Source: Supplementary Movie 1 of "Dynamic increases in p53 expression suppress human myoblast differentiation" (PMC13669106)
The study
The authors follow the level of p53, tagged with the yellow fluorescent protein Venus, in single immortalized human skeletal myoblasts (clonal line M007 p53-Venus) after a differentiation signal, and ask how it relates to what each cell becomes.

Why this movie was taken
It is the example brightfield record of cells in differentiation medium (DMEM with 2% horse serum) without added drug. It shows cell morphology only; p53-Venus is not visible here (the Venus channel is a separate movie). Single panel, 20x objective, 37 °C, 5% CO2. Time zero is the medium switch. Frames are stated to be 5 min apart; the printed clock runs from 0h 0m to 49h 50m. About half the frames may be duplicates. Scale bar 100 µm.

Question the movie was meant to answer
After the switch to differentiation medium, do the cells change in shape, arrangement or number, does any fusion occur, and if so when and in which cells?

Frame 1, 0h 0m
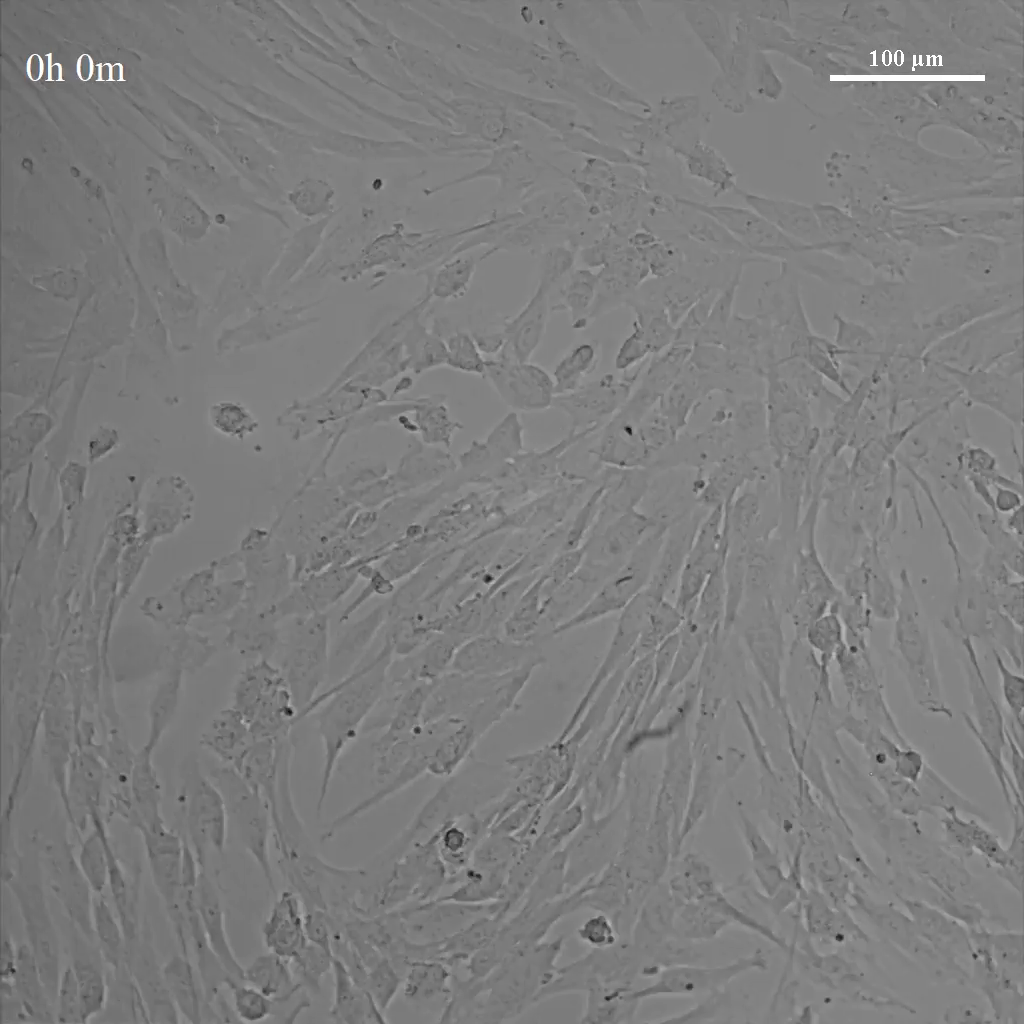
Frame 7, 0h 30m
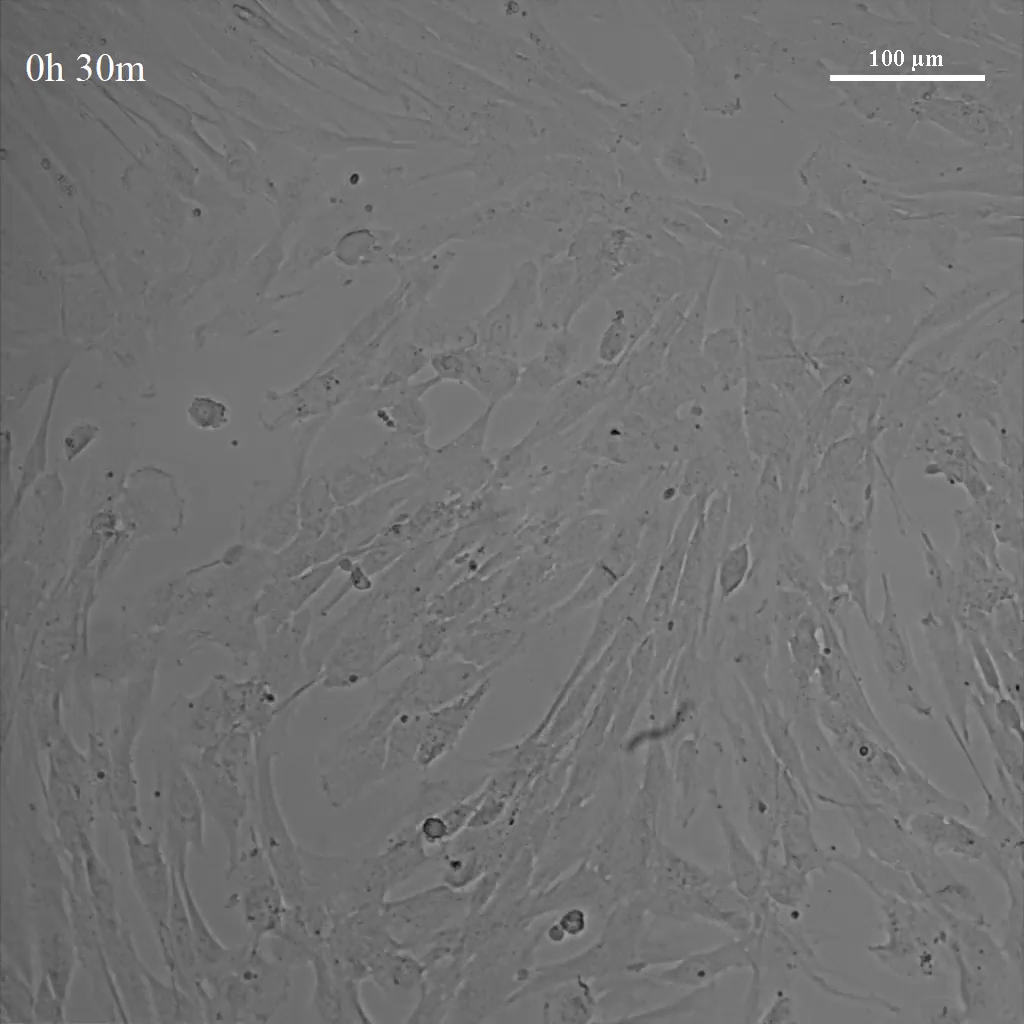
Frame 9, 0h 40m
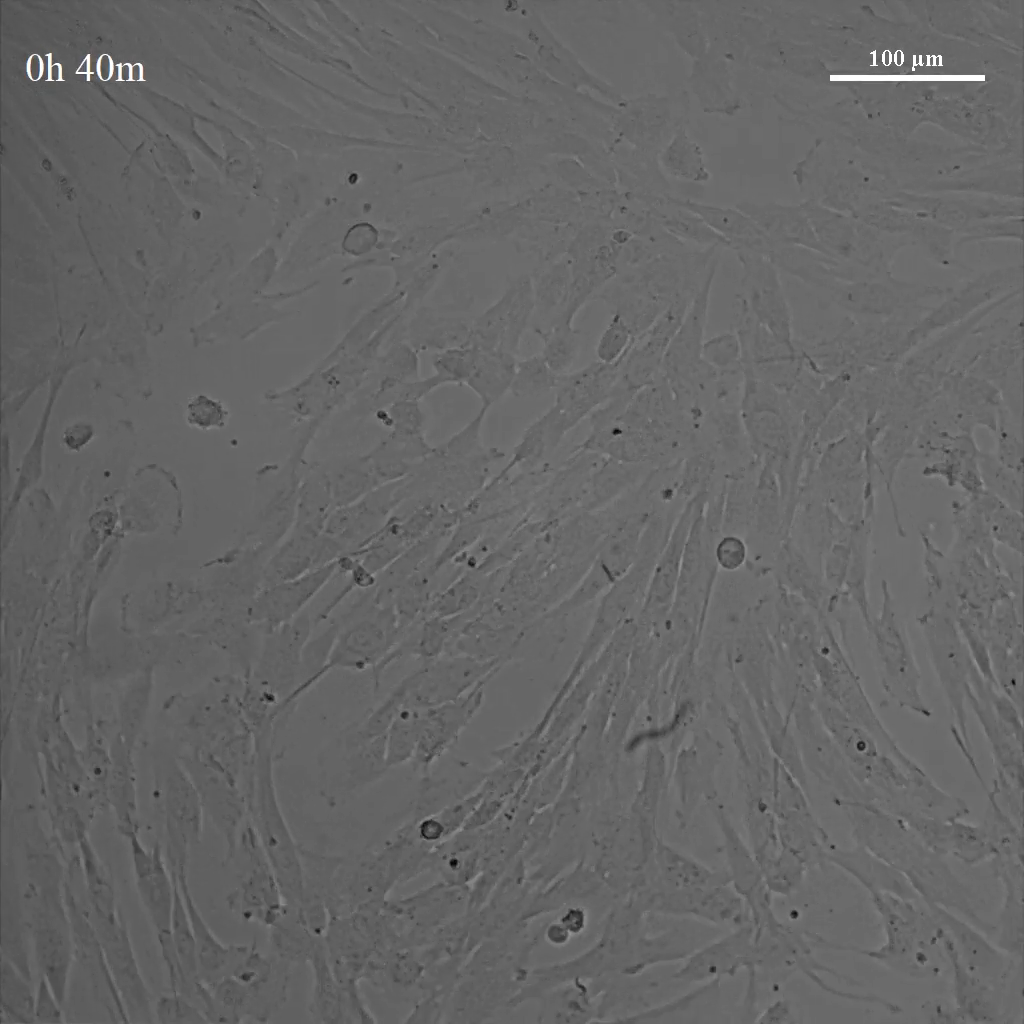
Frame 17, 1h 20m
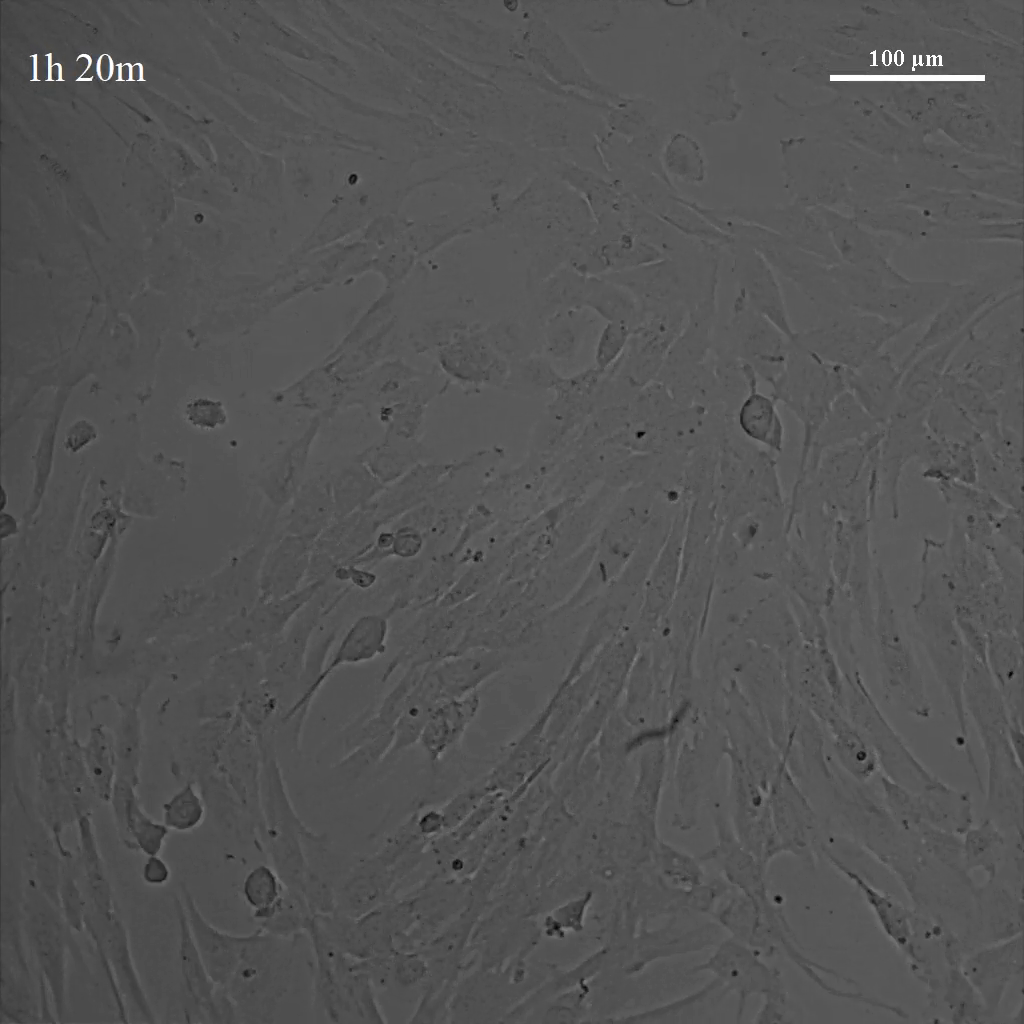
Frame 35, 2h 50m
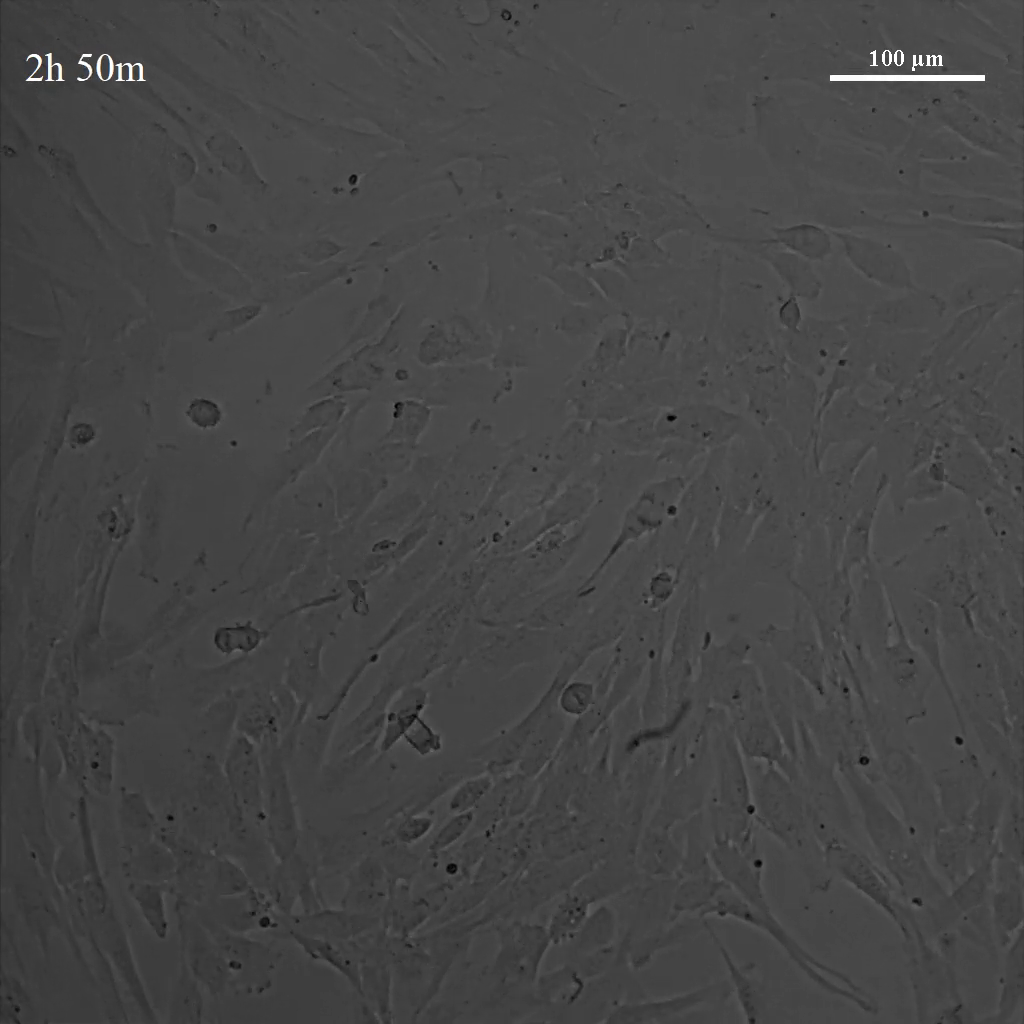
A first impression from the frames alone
Rounded, ragged or granular cells that look dead repeatedly recover and spread. Seen: the left-gap body stays compact for about 10 h and then flattens by 11h. The dark rough ball at the bottom near 16h20 gives way to a spreading granular cell by 17h25. The granular upper ball at 44h10 sends out a process and is bipolar by 45h40. Known: blebbing can be reversible, sublethal caspase activity has been reported in differentiating myoblasts, and cells can recover from early apoptosis (anastasis). Inference: some cells may pass through a reversible blebbing or loosely attached state. If so, scoring death from brightfield shape would misassign fates when p53 level is related to fate.

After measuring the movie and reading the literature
Some balled-up muscle precursor cells spread again
In one movie, five human muscle precursor cells, three of them seen before, during and after, were rough or granular balls for a while without visibly dividing and then flattened again, so a round ragged shape alone does not prove a cell is dead.

Cause comes last here because it could not be tested: these files hold no caspase, membrane, adhesion or DNA marker. What can be seen is that some balled-up myoblasts spread again.

Of about 15 clear balls lasting an hour or more in this movie, sorted by eye, 5 respread, about 7 divided and 3 shrank or vanished. Three of the 5 were seen before, during and after.

The best is the cell at the top of the upper chain. It is a long spindle, drops its lower process by frames 521-522, is a granular ball for about 80 minutes, puts out two processes at 546-549 and is a spindle by 555. The bright scrap on its tip is separate debris. The bottom-edge ball at 16h20 is one phase of a single cell that goes from spread to compact and back about four or more times between frames 139 and 271. A third cell, not on the reader's list, rounds into a spiky ball for about 2.8 h and flattens. The left-gap ball flattens between 10h20 and 11h20, but its start is not recorded and a neighbour touches it as it flattens, so it is weaker. One more cell rounds only briefly. The Nutlin-3 movie adds one clear cell, while other balls there do not recover.

Video2 is the same field, so the Venus channel could be read. Two of three recovering cells with a reading beforehand brighten when round and dim when flat; the third was already bright. One of two dying balls does the same, and dividing balls are mixed. Near noise and dependent on cell thickness, this neither shows a p53 pulse nor tells life from death.

My inference, about 70% and for these cells only, is temporary loss of attachment with contraction in living cells. Against it, the best cell's ball has the size and duration of a dividing cell, so failed mitosis stays possible; sublethal caspase activity is also not excluded.

The nearest paper I opened describes blebbing, amoeboid movement of viable myoblasts (PMC8523994); recovery from started apoptosis is known in other cells (PMC6170572). What remains new is a handful of tracked human examples after a differentiation signal.

The parts of the source paper I read or searched do not describe this; its main figure images were not available. It sorts live cells into fused and unfused, so the warning about scoring death does not directly touch its comparison.

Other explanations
1) Failed mitosis or slippage, about 12% (case 3, possibly case 1; less for the cycling case 2 cell). For: mitotic size and a duration like that of divisions. Against: one-sided loss of a process first, no metaphase plate seen, prompt return to a spindle. Test needed: DNA marker; cannot be run. 2) Sublethal caspase activity or anastasis, about 10%. For: blebbed, granular, recovers; shown in other cells (PMC6170572, opened). Against: no fragmentation seen and no death stimulus is removed. Test needed: caspase reporter and membrane dye; cannot be run. 3) A different cell moved in, or the ball was engulfed: about 15% for case 1; about 5% for the others, which were viewed at gaps of 1-12 frames rather than at every frame. 4) Focus, illumination or splicing: under 2%; neighbours stay sharp, no identical frames.

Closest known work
Nearest: PMC8523994 (opened by keyword). Same: viable myoblasts with dynamic surface blebs and amoeboid movement, linked to migration and fusion, citing Otto 2011 (not opened). Different: mouse knockout study; the passages read do not track ball-then-respread episodes. PMC6170572 (opened by keyword). Same: shrunken, blebbing cells regain shape. Different: mainly HeLa after a removed death stimulus, with caspase and mitochondrial markers. Left as new: only the tracked examples in human myoblasts after a differentiation signal (5 cells here, 3 with a full record; 1 clear cell in Video3). Abstracts only, not opened: PMC9942801 (survival of caspase activation), PMC3997007 (caspases in myoblast differentiation), PMC5967302 and PMC12897927 (phosphatidylserine on viable myoblasts), PMC10912675 (live tracking of differentiation).

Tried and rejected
Energy-peak detector gave 2375 tracks and was dropped; the ring detector recovered cases 1 and 3 and several divisions but also picks up nuclei and flat cells, so rows were sorted by eye and no rate is claimed. Track 12 (frames 139-166) first looked like a recovery but appears to split at 146-149, so it is counted as a probable division. The later ball at (200,405) is not case 1 again: a spindle enters from the right beforehand (frames 201-232). Venus as a viability test failed: recovering, dying and dividing balls overlap. Case 2 Venus not testable: outside the Video2 crop.

